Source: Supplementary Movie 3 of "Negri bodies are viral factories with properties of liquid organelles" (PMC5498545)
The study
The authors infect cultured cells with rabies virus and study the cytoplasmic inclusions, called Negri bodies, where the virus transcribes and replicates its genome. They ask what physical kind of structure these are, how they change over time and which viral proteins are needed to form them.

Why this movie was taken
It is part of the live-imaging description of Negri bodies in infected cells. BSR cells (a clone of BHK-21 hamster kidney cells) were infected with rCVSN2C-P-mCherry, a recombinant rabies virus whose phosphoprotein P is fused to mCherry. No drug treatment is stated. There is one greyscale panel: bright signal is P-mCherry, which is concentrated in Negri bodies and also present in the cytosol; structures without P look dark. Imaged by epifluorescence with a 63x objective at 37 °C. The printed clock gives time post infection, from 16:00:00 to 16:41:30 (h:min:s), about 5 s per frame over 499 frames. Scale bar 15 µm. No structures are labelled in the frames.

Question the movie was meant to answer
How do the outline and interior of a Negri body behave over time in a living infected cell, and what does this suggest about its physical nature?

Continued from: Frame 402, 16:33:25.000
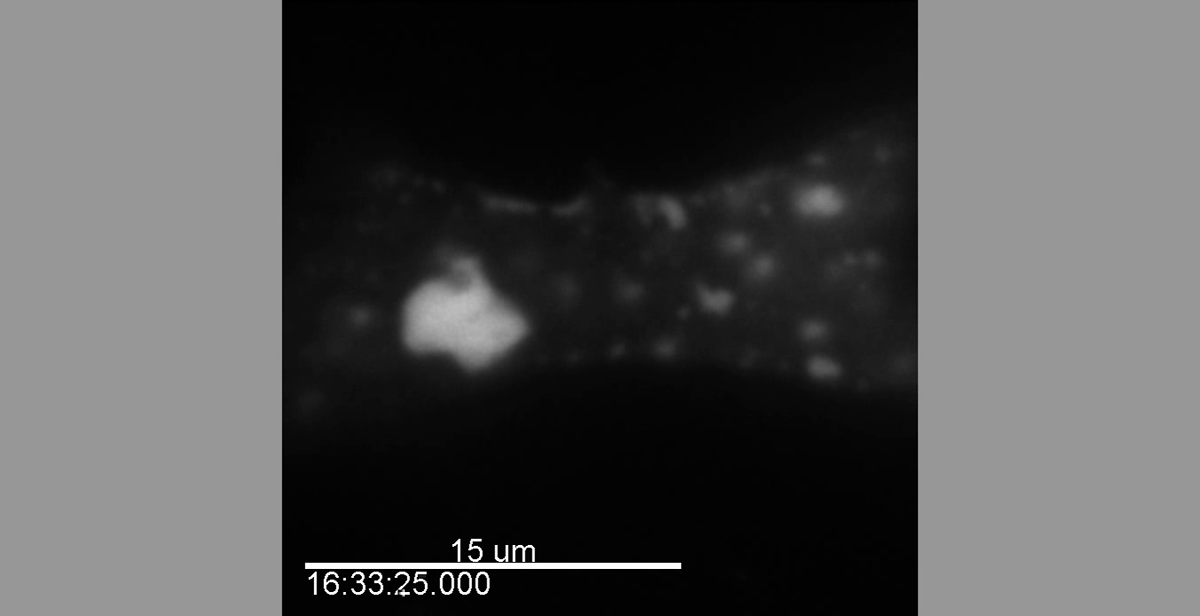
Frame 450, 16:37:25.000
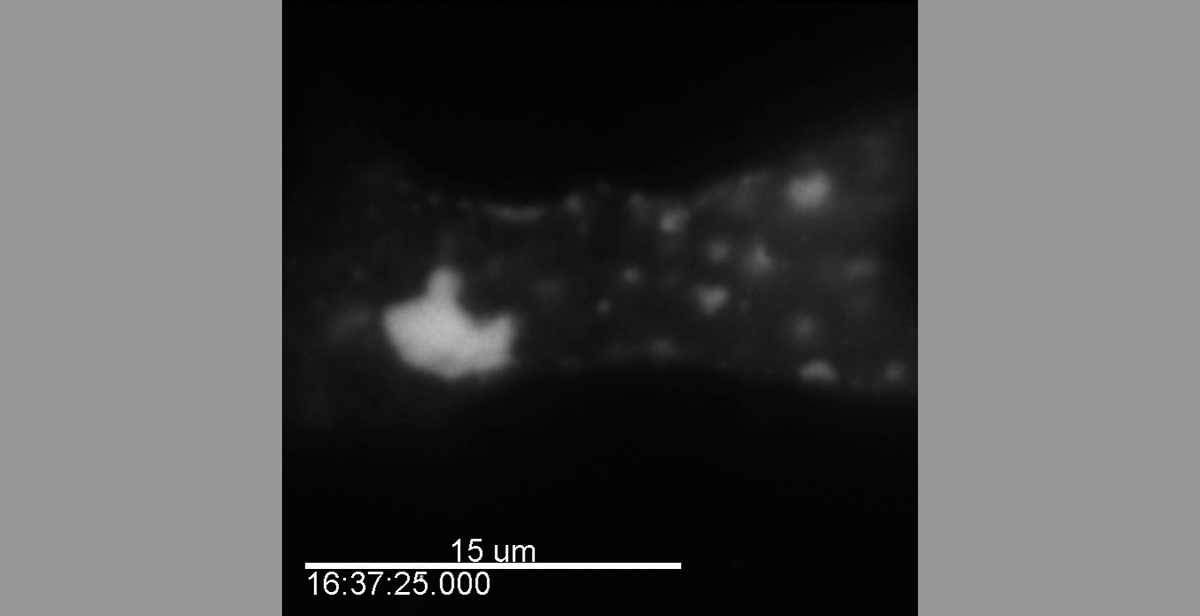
The Negri body empties its P-poor pocket slowly and leaves behind a scrap of the rim, then is moulded again into two arms around a bay. By 16:33:40 part of the faint lip over the pocket has come away as a small P-containing spot about 1 µm beyond the cone, with darker cytosol between. It lingers there for about two minutes, and may be leftover rim or nucleocapsids, which other work shows are ejected from Negri bodies (PMC9767369). The recess left by the pocket is hooked over again at 16:34:20 and fills only by about 16:35:00. A fresh P-poor patch enters the cone's base at 16:35:15, shifts toward the bay and is gone by 16:35:40, so traffic through this lobe continues. The recess on the opposite flank also fills in.

Between the cone and the neighbouring end, a sharp cleft cuts in by 16:34:45, then widens into a smooth bay about 2 µm across by 16:36:45. A rounded, P-free organelle probably wedges in there, though P-mCherry cannot show it. By 16:37:25 the cone has narrowed to a finger-like knob about 1 µm wide, with a faint wisp beyond it that suggests pulling or material out of focus. The other arm's end becomes notched. The knob stays attached, so this is not fission.

Deeper in the cytoplasm, an irregular inclusion rounds up by 16:36:05, then turns angular. Another stretches along the cell margin at 16:35:25 and compacts into a dome, again showing reversible deformation.

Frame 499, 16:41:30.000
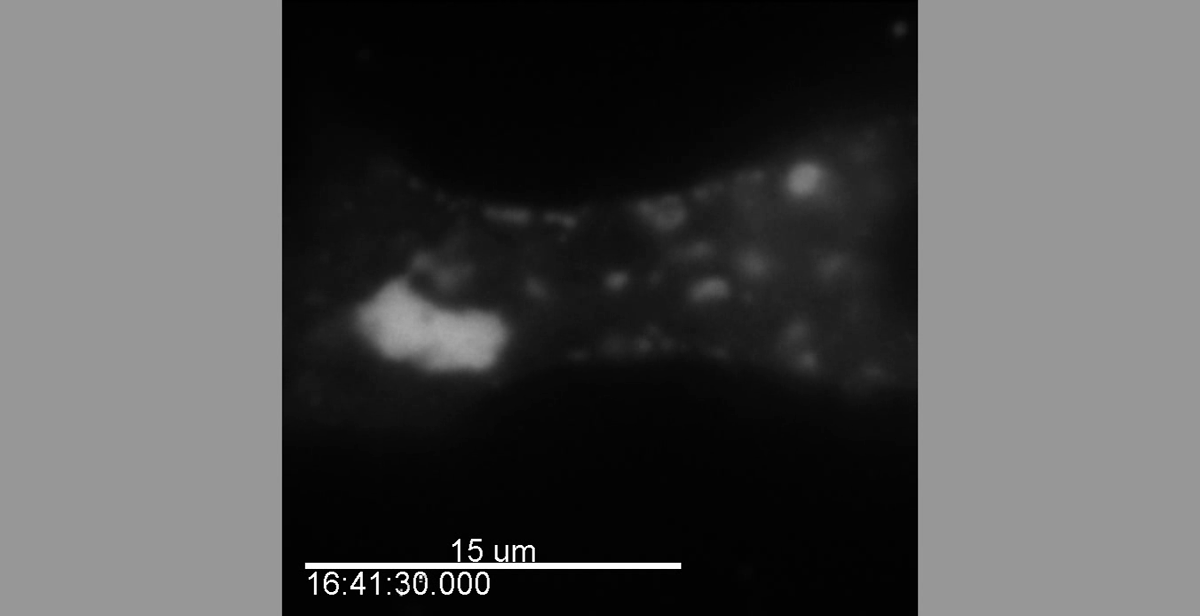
The Negri body reabsorbs its necked knob, but the same lobe then gives way to a faint, looped fringe of P-containing material. By 16:38:05 the neck has broadened into a cone, as surface tension would favour, and the notched end of the other arm becomes blunt and smooth by 16:39:30. By 16:40:50 a P-poor gap under 1 µm wide undercuts the cone. By 16:41:30 dim patches lie beyond that gap, attached to the body at one corner if at all. This could be another pocket opening, or thin material being drawn away, perhaps nucleocapsids; partial defocus prevents calling it release. The opposite flank is dented again.

Deeper in the cytoplasm, a two-lobed inclusion rounds up by 16:41:30, while one at the margin becomes ring-like around a P-poor centre.

Across 41 minutes, the body's fusion, healing and recovery without fracture support a liquid-like structure, continually deformed by its surroundings. Shape alone cannot measure viscosity, P exchange or exclude every membrane.

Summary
Rabies virus concentrates its phosphoprotein P, a polymerase cofactor, in a cytoplasmic Negri body; other work shows viral RNA is made there. In this BSR cell one body, about 4 to 5 µm across, persists for 41 minutes while its shape keeps changing. A P-poor pocket about 1 µm wide darts through the interior in bursts and leaves through the flank, which closes behind it (16:00:25 to 16:01:40). A smaller pocket leaves through the concave flank at about 16:13:10. A third pushes in from a bay at 16:29:30, crosses the lobe and breaks its rim from 16:32:55; the recess fills only by about 16:35:00, leaving a faint P-containing scrap outside. Two small neighbours fuse with the body (16:10:35 to 16:14:20), the larger after minutes of lying close by. The body is drawn into two arms by 16:19:50, partly recovers by 16:22:55, and twice starts to pinch off a bud that it takes back (by 16:27:40 and 16:29:00). At the end it is elongated and indented, with a faint P-containing fringe nearby. Surface tension probably rounds and heals it, while unlabelled organelles or cytoskeleton probably deform it. The smaller inclusions bend and compact, some apparently merge, and one apparently divides.

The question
The movie answers this partly. It describes the behaviour clearly: the outline dents, stretches and recovers, and the interior stays evenly rich in P, apart from P-poor pockets that can enter, move, exit and heal over. The best evidence for a liquid-like body is the first expulsion (16:00:25 to 16:01:40), the two fusions (16:10:35 to 16:14:20) and the entry and healing of the third pocket (16:29:15 to 16:29:55). A rigid aggregate does not fit. However, the body stays out of round, about 1.1 to 2.3 times as long as wide, whereas a Negri body in another cell of this study at 15 h stays nearly spherical. Forces or a viscoelastic component must therefore matter. In other work P recovers after bleaching but nucleoprotein does not, and late Negri bodies lose their round shape as a double membrane wraps them (PMC9767369). Shape in one focal plane cannot measure viscosity, show exchange of P or rule out a membrane.

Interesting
The first pocket rests, then runs about 1 µm in 5 s or less, once reversing. That looks like a vesicle carried by a motor through the body rather than trapped cytosol, and stress-granule material is a third option (PMC5066959). I am confident of the jerky motion, but not of the cargo. Membrane, G3BP1 and microtubule markers, imaged about once a second in three dimensions, would separate these.

The larger neighbour stays close to the body for minutes before fusing. A thin layer of cytosol or membrane could delay contact, though different depths are also possible. My confidence in a real barrier is low. Fast volume imaging with an endoplasmic reticulum marker, then correlative electron microscopy, would test it.

The body drifts roughly 3 to 4 µm along the cell while the cell margins hardly move, and bays and abrupt P-poor cuts come and go in its flank. Organelles or motor-driven flows may push and mould it, perhaps also drawing out the scrap and the final fringe. I am fairly sure of the drift, the bays and the cuts, but not of their cause. Labelling organelles and microtubules, and depolymerising microtubules or actin separately, would show what applies the force.

